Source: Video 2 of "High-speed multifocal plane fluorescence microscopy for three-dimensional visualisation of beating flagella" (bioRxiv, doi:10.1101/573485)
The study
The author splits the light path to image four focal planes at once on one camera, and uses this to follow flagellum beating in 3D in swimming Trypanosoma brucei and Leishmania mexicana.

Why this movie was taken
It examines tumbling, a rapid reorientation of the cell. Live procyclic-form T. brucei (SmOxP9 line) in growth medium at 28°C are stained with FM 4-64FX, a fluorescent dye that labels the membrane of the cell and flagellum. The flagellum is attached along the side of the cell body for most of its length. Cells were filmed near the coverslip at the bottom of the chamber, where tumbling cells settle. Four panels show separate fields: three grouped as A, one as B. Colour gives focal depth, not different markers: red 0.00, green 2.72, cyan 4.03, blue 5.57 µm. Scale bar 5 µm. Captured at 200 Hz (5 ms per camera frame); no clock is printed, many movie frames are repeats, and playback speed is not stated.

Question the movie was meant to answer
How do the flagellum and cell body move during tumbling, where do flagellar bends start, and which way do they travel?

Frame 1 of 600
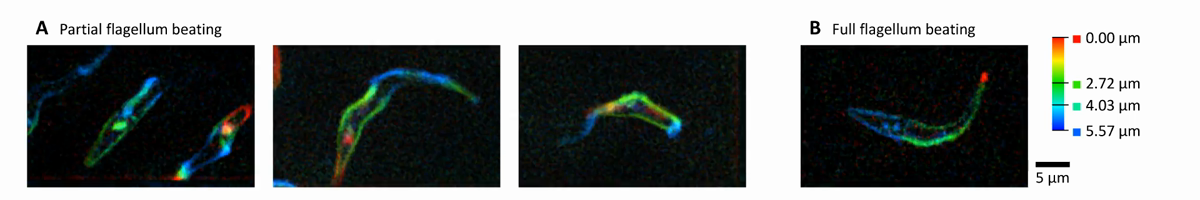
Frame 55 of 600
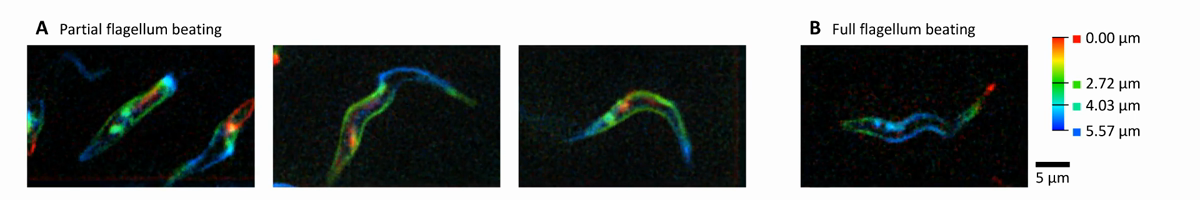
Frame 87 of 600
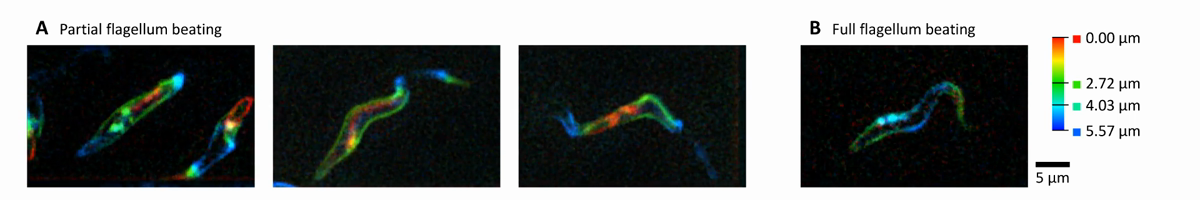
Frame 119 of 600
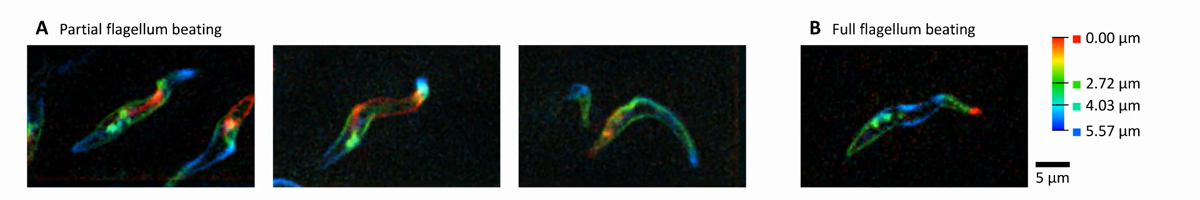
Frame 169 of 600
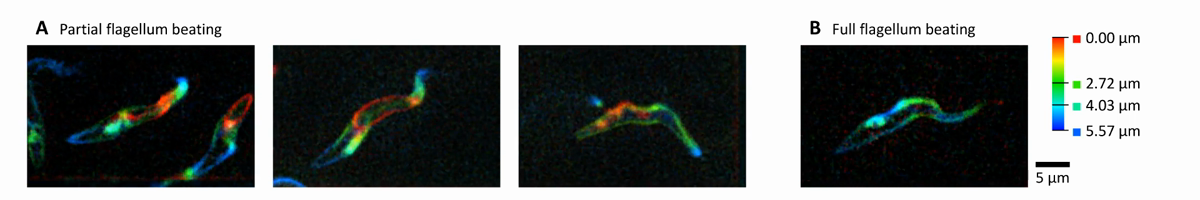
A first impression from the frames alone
Beat period may lengthen with the length of flagellum that bends. From the notes: the first cell, with bending confined distally, recurs about every 24-34 movie frames. The second and third cells recur near 63 late in the movie, with the second's bends involving the anterior body. Cell B bends over nearly its whole length, and its new posterior bends appear around 251-269 and 397. Inference: the active length, or the distance a bend must travel, may set the interval between bends. The near factor of two between the first and second cells could be chance with four cells.

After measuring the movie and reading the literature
Four trypanosomes cannot link beat period to length
Tumbling trypanosomes in this movie beat at clearly different rates, and the cell with the shortest beating part is the fastest, but among the other three cells longer beating does not mean slower beating, so four cells cannot settle whether the two are linked.

The decisive tests cannot be run here. To show that beat period grows with the length of flagellum that bends, one needs many tumbling cells and a cell that changes its starting point for several beats. This movie has four cells, and most switches cover about one cycle.

When a trypanosome tumbles, its flagellum bends from base to tip, and in most cells only the distal part moves. The movie's frames are distinct and 5 ms apart. Traced centrelines, checked by overlay, show bends moving towards the tip. Cell 1 beats every 24-36 frames. Cell 2 beats about every 65-80 after frame 160 and cell 3 about every 63 late in the film. Cell B is irregular. The reader's timings for cells 1-3 are therefore roughly right. The claim that cell 2 bends much more of its length than cell 1 is not: both start bends distally.

Does length order the periods? Cell 1 has the shortest beating part and is fastest, so all three pairs that include it agree with the reader. Among cells 2, 3 and B none of three pairs agrees at one threshold and one of three at the other. Cells 1 and 2 differ 1.3-fold in length but 2.4-fold in period, against simple proportion in that one pair.

Changes within cells are split. Cell 1 slows without lengthening. Cell B leans the reader's way, with nominal periods. Pooled slopes are -0.15 (p 0.49) or +0.29 (p 0.063), depending on threshold. Two early windows left out of that calculation favour the reader: cells 2 and 3 both had shorter beating parts and shorter periods early on, though from few cycles. General slowing could give the same pattern. Cell 1's intervals lengthen through the film (p 0.036) and a neighbour in Video 1 goes from 50 to 58 frames; there is no light control.

No cause is tested. Slower bend travel could account for cell 2 against cell 1, but cell 3 has fast bends by the same measure and still a long period.

The source paper reports partial and full beating at about 5 Hz for the partial cells. Its Figure 2 stamps span 120, 175, 210 and 335 ms, so unequal timing is already visible there. The published version cites 3-5 Hz for reversed procyclic beats, and reversed beats are known to be slower. What is left as new is a small set of per-cell measurements. The most likely reading is ordinary variation between cells; a length effect is neither shown nor excluded.

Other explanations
1. Beating length or travel distance sets the period (first reader). About 25%. For: cell 1 shortest and fastest; early-to-late shifts in cells 2 and 3; 30% within-cell slope +0.29, p 0.063. Against: order fails among cells 2, 3 and B; cell 1 slows without lengthening; bend transit in cell 1 (41-57 ms) is well short of its 130-165 ms period, though speeds are rough.

2. Slowing through the recording (light, dye, energy loss). About 20% as a contributor; it would also mimic the shifts in cells 2 and 3. For: cell 1 interval slope +0.84 frames per 100 frames, p 0.036; Video 1 neighbour 50 -> 58. Against: cell 1's change is far smaller than the cell-to-cell spread; crest intervals in cell 3 show no clear trend (p 0.64, 4 intervals); no illumination control.

3. Projection artefact in LENGTH. Cells rotate and tips leave the focal range (cell 1 tip 142 -> 200 px). Does affect the length axis; hue-based depth corrects it only crudely. It does not create the period differences.

4. Drag from contact, orientation or the coverslip. Not excluded.

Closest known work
Nearest: PMC6737910 (opened by passages; published version of the source). Same cells and movie; cites 3-5 Hz for reversed beats in procyclic T. brucei. Left as new: only the per-cell periods and beating lengths here, which do not establish a rule.
PMC3499580 (opened by passages): bloodstream forms, base-to-tip 13.1 Hz against tip-to-base 18.3 Hz; no test of beating length in the passages read.
PMC11971395 (opened by passages and one section): Leishmania mutants; proximal-specific proteins change frequency of tip-to-base beats along the whole flagellum. Other species and direction.
PMC9536576 (opened by passages): LC2 knockdown raises T. brucei beat frequency and alters direction bias.
PMC7595685: abstract only, not opened.
Within 7 searches I found no test of period against beating length in tumbling trypanosomes.

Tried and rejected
Corrections to my first version: it gave "+/-" errors for the within-cell slopes. 0.49 was a p value and 0.33 was not an output; the outputs are slope -0.15, p 0.49 and slope +0.29, p 0.063 (these p values are too optimistic because cell means were removed). It also omitted the early windows of cells 2 and 3 and the fast bends of cell 3, all against my reading. "Not supported" is therefore withdrawn for "cannot tell".

Rejected measures: whole-panel self-similarity finds cell 1's beat but not those of rotating cells, so no peak there means nothing. First tracing failed on the white border; redone, checked by overlay. It jumps to a neighbour in cell 3 near frames 96 and 156, so only later frames were used. First speeds were unstable (15 to 220 um/s in cell 1); bounded lags were used, where 364 um/s (cell 2, 1-84) and 275 um/s (cell B, 131-250) still look wrong. I discarded those as implausible, so the speeds I kept, including cell 3's 186, are rough too. A check's lag method gives 88 um/s for cell 3 late and 110 for cell 1 late. Periods in checks were rounded by hand; B's are nominal.

